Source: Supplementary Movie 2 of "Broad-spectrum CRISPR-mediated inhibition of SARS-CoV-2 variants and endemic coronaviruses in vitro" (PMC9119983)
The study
The authors test whether the RNA-cutting CRISPR enzyme Cas13d, guided by crRNAs matched to viral RNA, affects infection of cultured human and monkey cells by SARS-CoV-2 and by the common-cold coronaviruses HCoV-229E and HCoV-OC43.

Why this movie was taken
It is one of four live-imaging conditions used to follow cell viability after 229E challenge. Here MRC-5 cells (human lung fibroblasts) were infected with 229E at a multiplicity of infection of 0.01, with no Cas13d or crRNA mentioned. The other movies show uninfected cells and infected cells carrying Cas13d with a non-targeting or a virus-targeting crRNA. Grey is brightfield; green is Cytotox Green Dye, which marks dead cells. In the Cas13d movies red marks Cas13d-expressing cells; no red label is described for this one. Single panel, Incucyte imaging system. The printed clock runs from 0 to 5 days; the methods state one scan every 3 h, but the frame count suggests about 2 h. Whether clock zero is the moment of infection is not stated. Scale bar 400 µm; field 0.80 x 0.65 mm.

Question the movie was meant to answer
Do the cells' appearance, number and dead-cell signal change over five days after 229E is added, and if so, when?

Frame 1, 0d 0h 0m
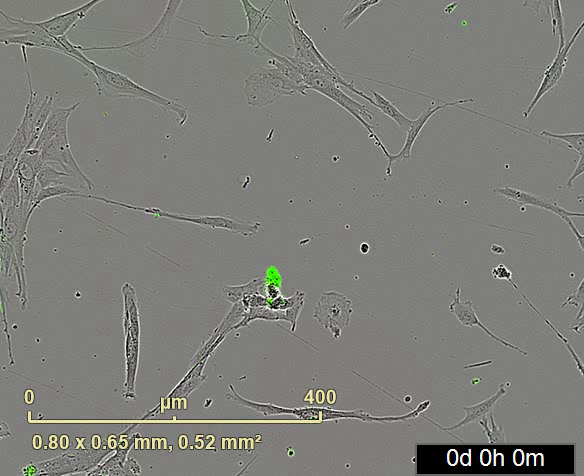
These are human lung fibroblasts, cells that grip the substrate through adhesions, pull themselves into spindles with actin stress fibres, and crawl and divide until they crowd one another. HCoV-229E is known from other work to enter through aminopeptidase N, copy its RNA genome in the cytoplasm on remodelled membranes, and release new virions that infect neighbours. At a multiplicity of 0.01, roughly one cell in a hundred should receive virus at first. With only a few dozen cells here, this field may hold none of them, so widespread damage would require spread over successive rounds. Cytotox Green is excluded by intact membranes and lights up on binding DNA, so it reports membrane rupture, a late step in death. No Cas13d is mentioned, so this condition shows the unprotected course.

The culture is now sparse and mostly healthy: most fibroblasts are spread or elongated, with long processes, and exclude the dye, leaving ample open substrate for growth. One strongly dye-positive body, probably a dead cell, abuts dark, granular, rounded material within a small cluster; the other signals are specks, mostly on debris. This death is already present at clock zero and probably reflects handling or normal turnover, though an earlier infection start cannot be excluded. It sets the baseline.

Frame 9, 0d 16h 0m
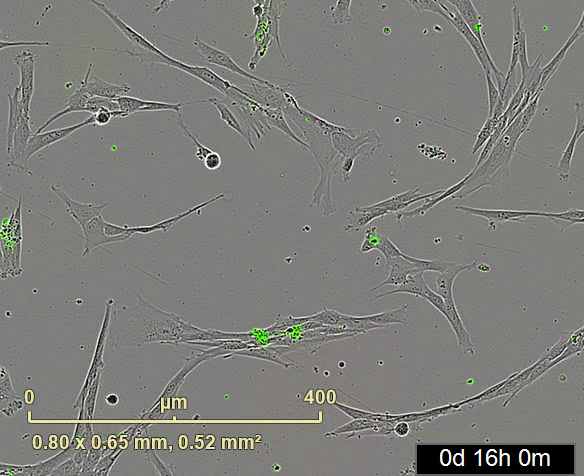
The fibroblasts are still crawling, spreading and regrouping, with no wave of death by 16 h. Spindles that lay apart now align into bundles, which implies working adhesions and actomyosin. The few rounded, dye-negative cells could be dividing, loosely attached or starting to die.

The central dead body broke into Cytotox-positive granules within two hours. These then stretched along the neighbouring spindles and by 16 h form two separate clumps carried in the bundle, while the surrounding cells look intact. The living fibroblasts have probably engulfed the corpse, as fibroblasts do elsewhere, though debris stuck to their surface would look similar. Farther up, a small dark body that excludes dye at 10 h is brightly positive by 12 h, so a dead cell or fragment has probably just ruptured. A spindle touches it at 14 h, and a similar, dimmer spot sits in a spread cell at 16 h, consistent with another pickup.

Dye signal can therefore mark dead remains held by living cells. New granular patches elsewhere may be the same or early damage. The quiet fits low-dose infection still limited to few cells, but cannot show whether 229E is replicating here.

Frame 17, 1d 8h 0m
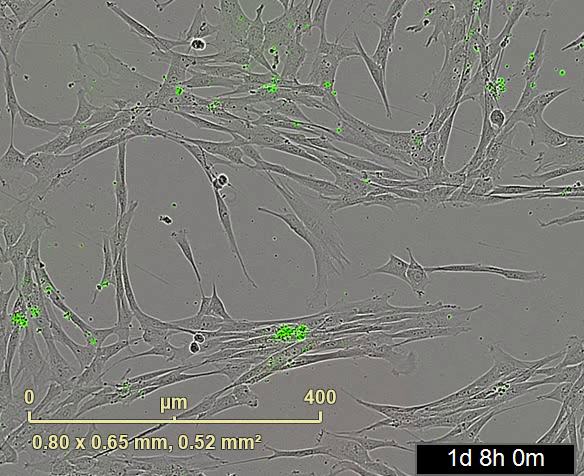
The fibroblasts are now multiplying faster than they are lost, and by 32 h they have knitted into broad, aligned sheets across what was mostly open substrate. From 22 h, dye-negative rounded cells appear repeatedly, several as matched pairs in close contact, as expected when a fibroblast rounds for mitosis and its daughters later flatten. Most are gone from those spots within hours without leaving a dye-bright corpse, so division now explains them better than early death. Migration into the field probably adds to the increase. As cells meet, contact guidance probably turns them parallel.

Cytotox signal has spread, but mainly as small granules along intact-looking spindles. The central clumps draw together and partly separate, yet stay within the bundle, which supports carried remains that are slow to degrade. New granules, especially in the upper bundles, could also come from a few fresh deaths. 229E could already be spreading silently, but no damage that outpaces growth is visible.

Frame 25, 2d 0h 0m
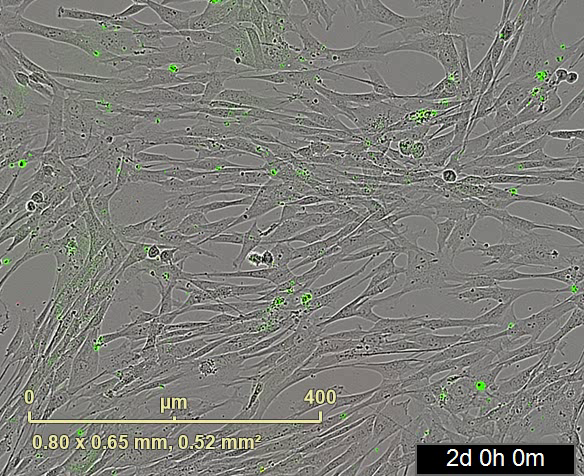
The fibroblasts have closed most of their remaining open ground and now form a nearly confluent, aligned layer at 48 h. The central gap filled fastest between about 34 and 42 h, as cells from its margins bridged it with broad lamellae and then packed in as parallel spindles. That is too quick for division alone, so migration probably did most of the filling. Dye-negative rounded pairs still recur, consistent with continued mitosis.

The central Cytotox-positive remains separated into two clumps by 40 h and are now smaller and more scattered. Living cells are probably dispersing them, and DNA breakdown may also be dimming them. Elsewhere, a crawling spindle reached a dark debris particle, which then appeared on or in it, strengthening the case for pickup.

A few swollen, vesicle-filled or lumpy rounded cells, some with little dye, could be early injury or infection, but they remain isolated. Growth still outpaces visible loss, so any 229E spread has not yet disrupted this layer.

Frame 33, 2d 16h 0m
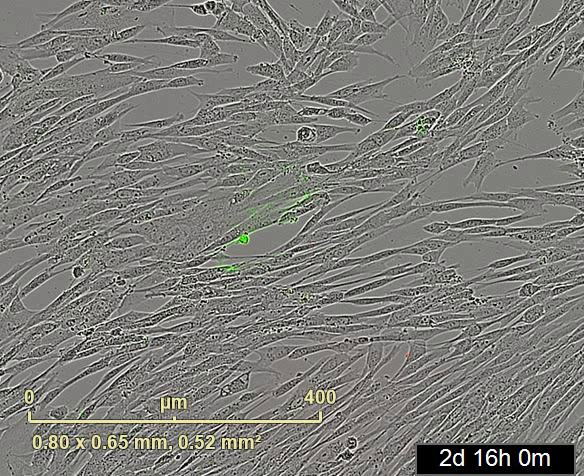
The fibroblasts have stopped gaining ground, and layer-wide injury now becomes visible before membranes rupture. Cell-covered area levels off near 56 h and slips by 64 h as gaps reopen. From about 60 h, spindles across the layer turn darker and more granular; by 64 h they carry about 1.7 times as many strong dark granules as the uninfected layer at the same hour and similar coverage. Infection has therefore probably spread widely. A dye-negative pair, apparently still joined by a narrow bridge at 56 h, is probably finishing division.

A broad, thin sheet fills the former opening left of centre. At 60 to 64 h it shows one clear, large oval nucleus, favouring a single very flat cell, though overlap or fusion is not excluded. At its edge, a rounded cell with little dye at 56 h is strongly Cytotox-positive by 58 h, so its membrane failed within about two hours. From 60 h, diffuse signal streaks along neighbouring spindles, probably DNA released from the corpse and caught on cells or matrix. At 64 h a clear gap flanks the remains.

Older granules fade mainly between 48 and 58 h. The uninfected layer also loses its granules as it closes, so degradation, washing away or display processing explains this better than infection.

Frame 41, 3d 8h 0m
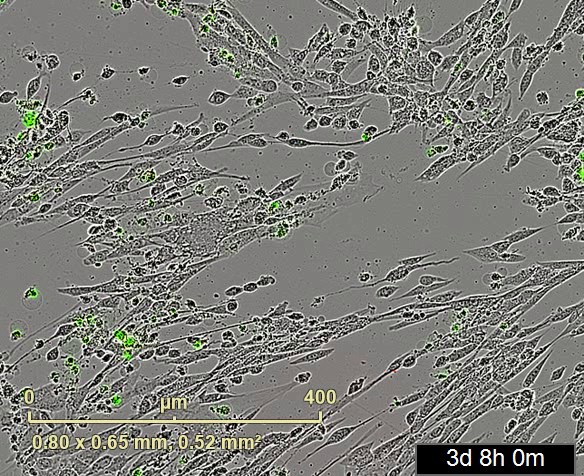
The fibroblast layer is now collapsing, reversing two days of net growth. At 66 h it is still nearly continuous, but by 70 h cells are pulling apart, and between 72 and 80 h most retract into narrow bundles or round up. Open ground widens first at the upper left and in the gap beside the earlier corpse, while the upper-right layer holds longest. The uninfected layer stays confluent over these hours, as does the one carrying virus-targeting crRNA, whereas the non-targeting one is also retracting. Crowding or nutrient loss alone therefore explains this poorly, and earlier hidden rounds of 229E infection would leave many cells failing together.

Most rounded cells still exclude Cytotox, so lost adhesion and cytoskeletal failure precede membrane rupture, even though dye-positive area rises from about 0.07 to 0.6% of the field. One cell in the left gap is rounded and dye-negative at 70 and 72 h, then dye-positive with a thin-walled membrane balloon at 74 h, a lytic form of death. Dye therefore undercounts damage at 80 h.

The broad thin sheet turns densely granular and vesiculated but stays attached; with only one clear nucleus seen in it, a virus-fused syncytium is less likely than one flat, sick cell.

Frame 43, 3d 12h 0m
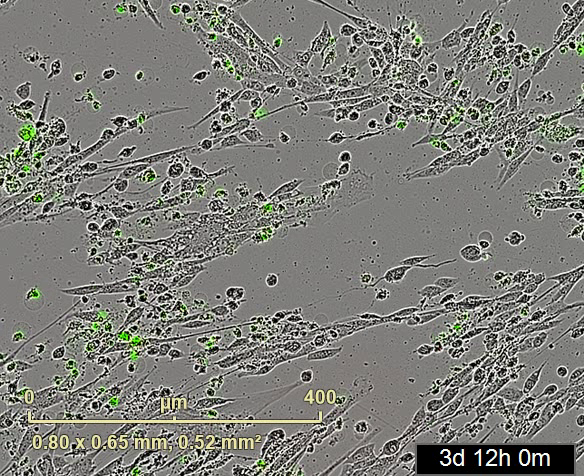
The fibroblast collapse is now deepening within the bundles: adhesions keep failing, and the surviving strands break up faster than membranes rupture. A long spindle bridging the upper gap narrows around its cell body by 82 h. By 84 h the bridge is broken and that body sits as an isolated round cell, probably because an end detached under residual actomyosin tension. Near the lower bundle, a small spread group contracts to a spindle by 82 h, then at 84 h leaves a rounded cell beside a smaller one with a clear balloon. Both show little or no dye, so ballooning may precede detectable rupture in some cells.

Cytotox signal rises by about half in four hours, with new spots in the left clusters as well as the upper bundles, but still trails the rounding. The broad granular sheet stays attached and mostly dye-negative, though its margins retract and its thin right-hand extension condenses into a granular patch. Some spindles remain intact, so death is asynchronous, consistent with staggered 229E infection but not proof of it.

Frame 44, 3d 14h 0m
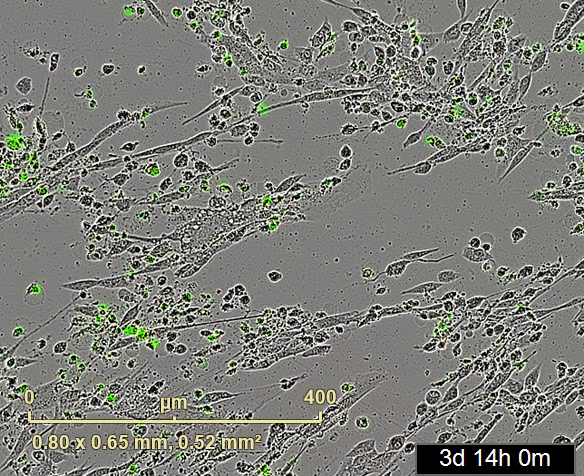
The fibroblasts are still losing anchorage, but some keep working cytoskeletons as their neighbours disintegrate. Beside the broad granular sheet, the lower-margin cells draw together into a narrow strap, opening gaps where looser tissue had bridged, probably by actomyosin contraction as weakened adhesions release. The sheet's body remains attached, vesiculated and largely dye-negative, while its right-hand extension fades to a thin ghost. That extension has thinned or slipped from focus; no nucleus is visible in it, so its breakdown would give little Cytotox signal.

At the upper left, a granular rounded cell is replaced by a large, clear, dye-negative balloon, again suggesting swelling before rupture. Nearer the sheet, smooth rounded cells become shrunken and lumpy. Cytotox rises by about a quarter, spread over many small spots in the left clusters and upper bundles, but signal still trails structural damage.

Near the lower bundle, the tethered round cell becomes a short spindle back along its process, so rounding is not always immediately terminal. This mixture fits asynchronous viral injury without proving it.

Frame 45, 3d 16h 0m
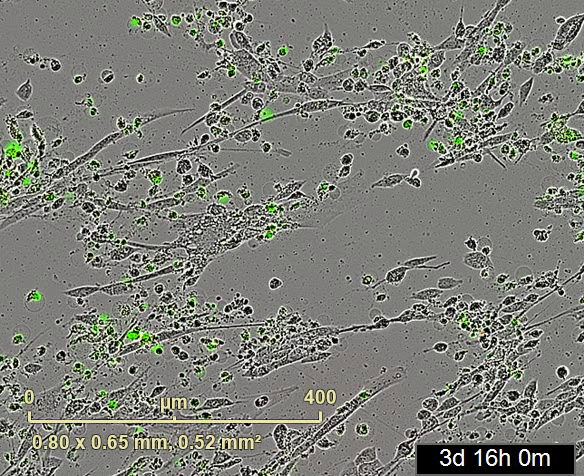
The fibroblasts are now breaking the last long strands into isolated cells, as adhesions to neighbours and substrate fail while some still pull. The upper-right bundle's lower strand loses its tapering tip. A spindle with a small, clear-blebbed rounded neighbour now sits alone just beyond it, probably the detached tip cell. Beside it, an elongated cell apparently rounds and turns lumpy, and the thin web at the bundle's right edge shrinks into granular tissue, so its lamellae have collapsed. Near the lower margin, a broad lamella also narrows into a strap, consistent with contraction without sufficient anchorage.

A round cell in the right-hand gap becomes lobed without clear dye, resembling apoptotic blebbing; alongside the earlier ballooning, that suggests more than one death route, though shape alone cannot settle it. Cytotox rises by about a fifth, most of it in the upper-right bundle, so rupture is catching up there first. The granular central sheet keeps retracting, mostly dye-negative. A few smooth spindles persist, so these cells may be uninfected or at an earlier stage.

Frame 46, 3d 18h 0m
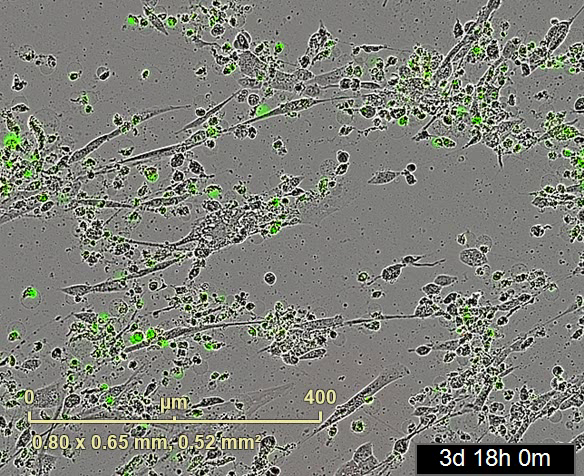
The fibroblasts are still losing anchorage within hours, with membrane rupture following behind. An isolated, dye-negative spindle at the upper left collapses into a few lumpy round bodies, and a diamond-shaped one right of the upper-right bundle is gone from its place. That bundle's lower strand has mostly broken up or been drawn into a compact granular cluster. Cytotox-positive area there grows by about half in two hours, and by roughly a quarter across the field, so this early-collapsed tissue is now rupturing in numbers.

In the lower bundle, cell bodies are drawn toward clusters at either end, leaving a thin, straight process between them, so some tension and attachment probably persist. Two rounded, largely dye-negative cells below the central sheet now sit within clearer balloons, again consistent with swelling before rupture.

The central sheet's lower-left corner pulls in, but its right-hand extension is again visible as a broad, thin film. Other thin lamellae also sharpen, so focus may contribute.

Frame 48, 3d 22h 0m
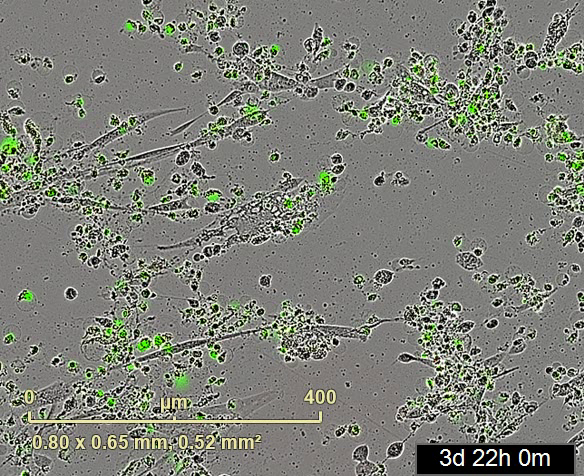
The smooth spindles that had outlasted their neighbours are now failing too, so many were probably at an earlier stage of injury, not spared. The large one in the lower gap is gone by 92 h, having detached whole or rounded up. The one below the central sheet is intact at 92 h, but by 94 h only lumpy bodies lie along its path. In the upper-right bundle, the main strand breaks into round cells. The long spindle reaching toward that bundle first withdraws its tip, then becomes granular and dye-speckled.

The central sheet's strap loses its far anchorage and recoils into a free end as holes open along the sheet, so some tension remains. Rupture is now gathering pace: Cytotox-positive area grows from about 1.6 to 2.3% of the field in four hours, in every part of it. A bright patch appears at the sheet's upper tip by 92 h, marking new rupture in or on it. Elsewhere, a faintly positive spot gives way to a diffuse cloud, probably spilled DNA, though an out-of-focus corpse would look similar. The smooth round cell in the open gap turns lumpy while still excluding dye. A few spindles hold on at the left and in the lower bundle.

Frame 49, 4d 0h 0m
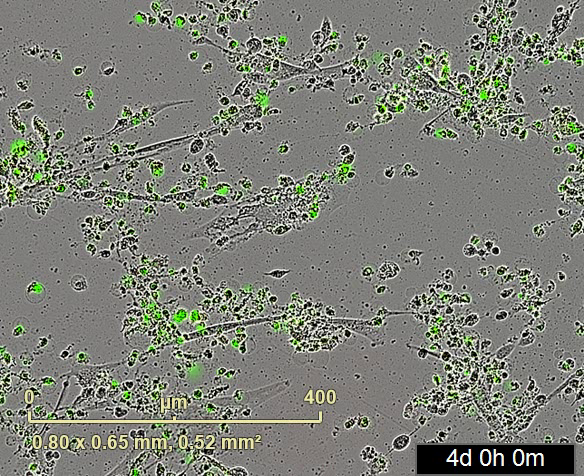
The remaining adherent fibroblasts are still drawing their tethers in, but one rounded cell apparently regains shape. The lumpy, dye-negative cell in the gap right of the lower clusters is now a small, two-pointed spindle in the same place. It has probably re-attached and rebuilt some cytoskeleton, though an incoming cell could have replaced it. This weakens any reading of lumpy rounding as irreversible.

The central sheet's free strap shortens into its body as the hole beside it enlarges, leaving thin film at the margin, consistent with recoil on few remaining anchors. In the lower bundle, loose tissue at the left gathers into a compact cluster around the spindle's end, while the spindle still holds tension. A pointed spindle in the upper left is lost or absorbed.

Cytotox-positive area keeps rising, from about 2.3 to 2.6% of the field, as many faint spots brighten across the left, upper and lower clusters. The diffuse cloud stays put, so if it is spilled DNA, it is probably snagged on something; an out-of-focus corpse fits equally well.

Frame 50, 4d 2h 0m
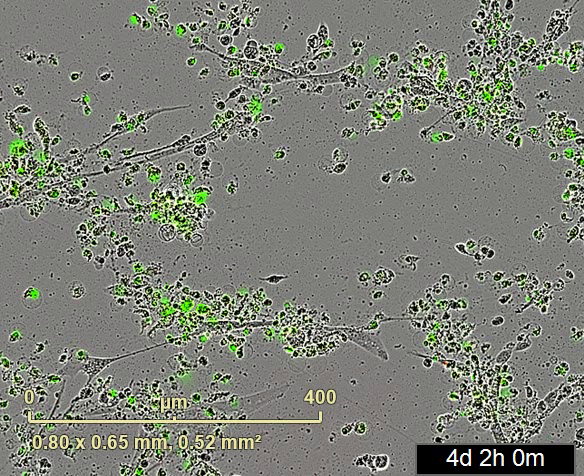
The central granular sheet has lost its last anchors on the open side and collapsed into a compact mass. Within two hours its far edge recoils roughly 200 µm toward the strand on its left, leaving almost bare substrate. A shortened strand still meets the mass, so residual tension probably pulled it that way once adhesions failed, though passive detachment and drift could contribute. Clear balloons now ring the mass, suggesting osmotic swelling. Its Cytotox signal looks denser and more widespread, but compaction concentrates existing signal, so new rupture is only probable. Whether the sheet was a syncytium stays open.

In the lower bundle, the spindle between the clusters shortens as tissue at its left end gathers inward. Below it, loosened tissue leaves a granular, spread cell with a long, taut process reaching that cluster, so some cells still bear tension. The small two-pointed spindle keeps its shape and place and excludes dye, which supports real attachment, whether it recovered or arrived.

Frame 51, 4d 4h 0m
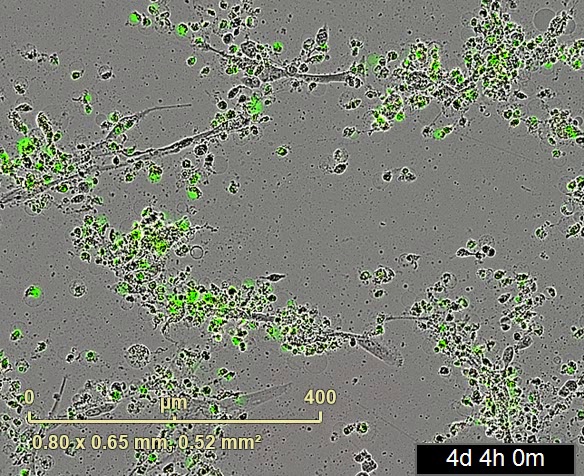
The collapsed central mass has let go of the upper-left strand and been drawn down and left by about 50 µm, joining loose cells beneath it into one clump continuous with the lower bundle. A bright Cytotox-positive cell that sat at its upper edge stays behind, so drift of everything nearby is unlikely. Residual tension probably pulled the mass once that link failed, though cohesion between sticky dying cells could help.

The spread cell below has lost its taut process. A large, vesicle-filled round body, essentially dye-negative, now lies along the process's former path, and a curled thread hangs from the cluster. The cell probably lost its far anchors, recoiled and rounded up, so its earlier tension did not mean lasting health. Its identity is inferred.

One strand of the upper-left bundle thins to a ghost beside a still-dark spindle. The small two-pointed spindle persists, dye-negative. Cytotox signal mostly moves with the tissue, so new rupture remains modest.

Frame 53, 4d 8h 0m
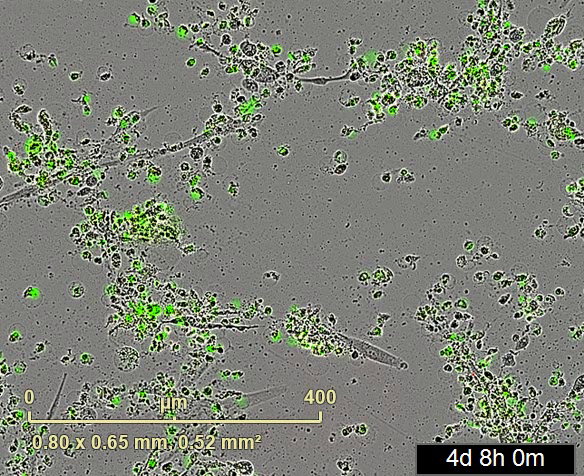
The lower bundle is snapping apart, showing that its link was still under tension. The spindle joining its two clusters holds until 102 h, then gives way by 104 h. The left cluster, with its brightest Cytotox-positive cells, recoils about 50 µm away from the break, trailing thin dark strands, while the right cluster barely moves. The adhesion probably failed near the right cluster.

The central mass also separates from this bundle and rounds into a compact aggregate. Cytotox signal now spreads diffusely through it, probably from new ruptures and spilled DNA, although compaction still contributes.

The small two-pointed spindle becomes lumpy by 102 h and fragmented by 104 h, still without clear dye, so its apparent recovery or arrival was short-lived. In the upper left, one spindle withdraws its long tip and the dark connecting strand turns beaded, so late survivors are still failing. The spindle at the bundle's right end, however, stays smooth and lengthens, retaining attachment and probably a working cytoskeleton.

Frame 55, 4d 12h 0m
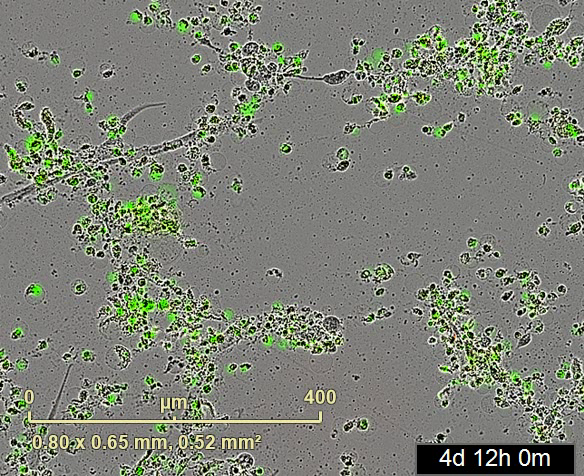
The late surviving fibroblasts are still losing anchorage: the smooth spindle at the right end of the lower bundle, which had just lengthened, is gone by 106 h. It probably detached, recoiled and rounded into the cluster, where a large, granular, dye-negative round body sits at 108 h. The cluster then elongates leftward, rejoining the tissue it had snapped away from.

The lower-right strand shortens by about 40 µm toward its upper end, mostly by 106 h, consistent with tension released by failing lower anchors, though passive slippage is possible. In the cell bridging the upper bundles, a narrow spindle becomes a swollen body on a thin tether, still without clear dye.

One upper-left spindle shows a longer, curved process, so its earlier withdrawal was not final, although focus may contribute. The central mass keeps its Cytotox signal and gains a rounded, diffuse dye patch at its upper edge by 108 h, probably DNA spilling into a ballooned remnant or an out-of-focus corpse. Dye-positive area across the field rises from about 4.0 to 4.8%, so cells that lost their shape hours ago are still rupturing.

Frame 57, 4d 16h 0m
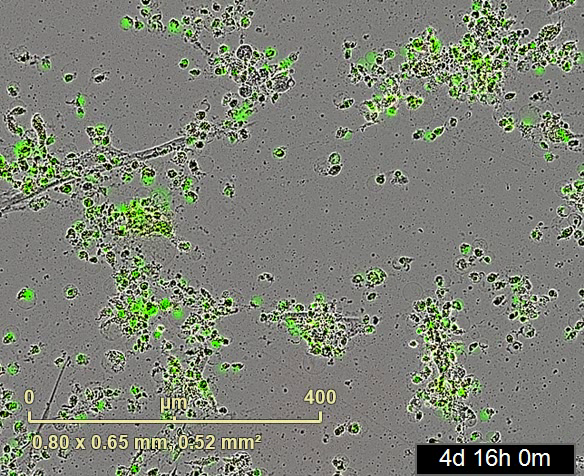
The last fibroblast strands are still releasing stored tension, but one cell in the lower bundle seems able to respread. The large dye-negative round body at its right end is replaced by 110 h with a broad, tapering process reaching toward small rounded cells. The same cell has probably reattached and extended, although a hidden neighbour could have done so. By 112 h the cluster has parted from the tissue on its left while the process still spans its right side, so pull from this anchor may have helped break the link.

The lower-right strand fails abruptly after 110 h. Its lower-right continuation disappears and the rest swings upright and condenses, probably because a distant anchor broke; the missing part may have left the field. In the upper gap, the swollen bridging cell rounds at 110 h, then its tether apparently reels it into the left cluster, still largely dye-negative. The curved upper-left process fades and vanishes, so its extension was brief. New Cytotox signal remains modest.

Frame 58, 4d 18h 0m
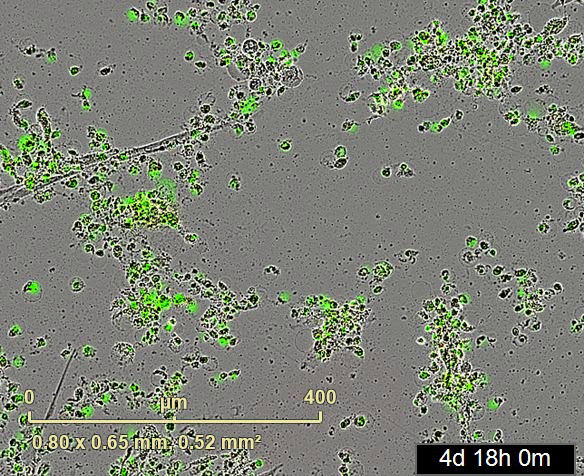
The lower bundle's apparent respreading has failed: its right cluster has lost the broad process and tightened into a compact clump, with no smooth extension left. The spreading cell probably lost its anchors, recoiled and rounded among its neighbours, so reattachment here again proved short-lived.

The granular strand descending from the left cluster has also broken. Most of it is gone from its former path, leaving a small balloon-bearing group, while tissue at the lower margin becomes denser. Residual tension probably drew the strand downward after its upper link failed, though passive slippage is possible.

In the upper left, one dark spindle now reaches roughly 50 µm farther toward the upper-central cluster, suggesting an active cytoskeleton, though focus could exaggerate its length. Within that cluster, an irregular body becomes a large, round, vesicle-filled cell without clear dye; it may be the bridging cell drawn in earlier. Cytotox signal changes little overall, so anchorage loss and swelling still outpace visible new rupture.

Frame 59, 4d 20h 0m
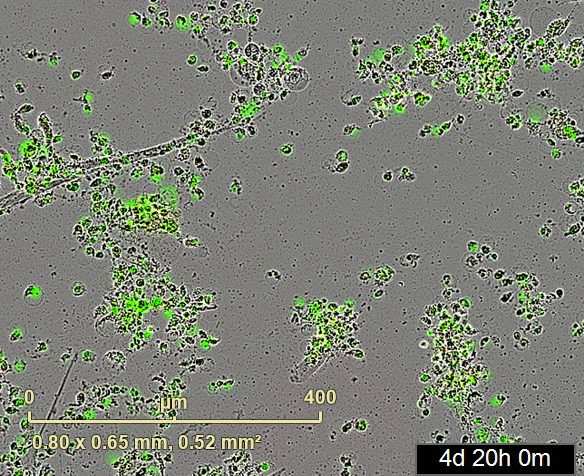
The dying aggregates are still contracting as their remaining anchors give way. The left cluster of the lower bundle, now merged with the central mass's remains, loses its rightward arm: the tissue is drawn roughly 50 µm back into the clump. Residual tension or cohesion among sticky dying cells could pull it in. Tissue at the lower margin keeps slipping out of the field, probably still on the same failing links.

The right cluster, a tight clump two hours ago, now trails a thin, straight-edged film toward the lower left. A surviving cell may be respreading, but stretching of a collapsed lamella as the clump shifts fits equally well, and earlier extensions here did not last. A nearby Cytotox-positive body joins its edge.

Clear balloons enlarge in the upper-central cluster and beside the upper-right bundle, as expected if ion and water control is failing. A vesicle-filled round cell below the left cluster again holds its granules to one side, as it did at 108 h, and its faint dye returns after dimming, so its membrane is probably leaking only slightly. Elsewhere, Cytotox signal mostly moves with the tissue.

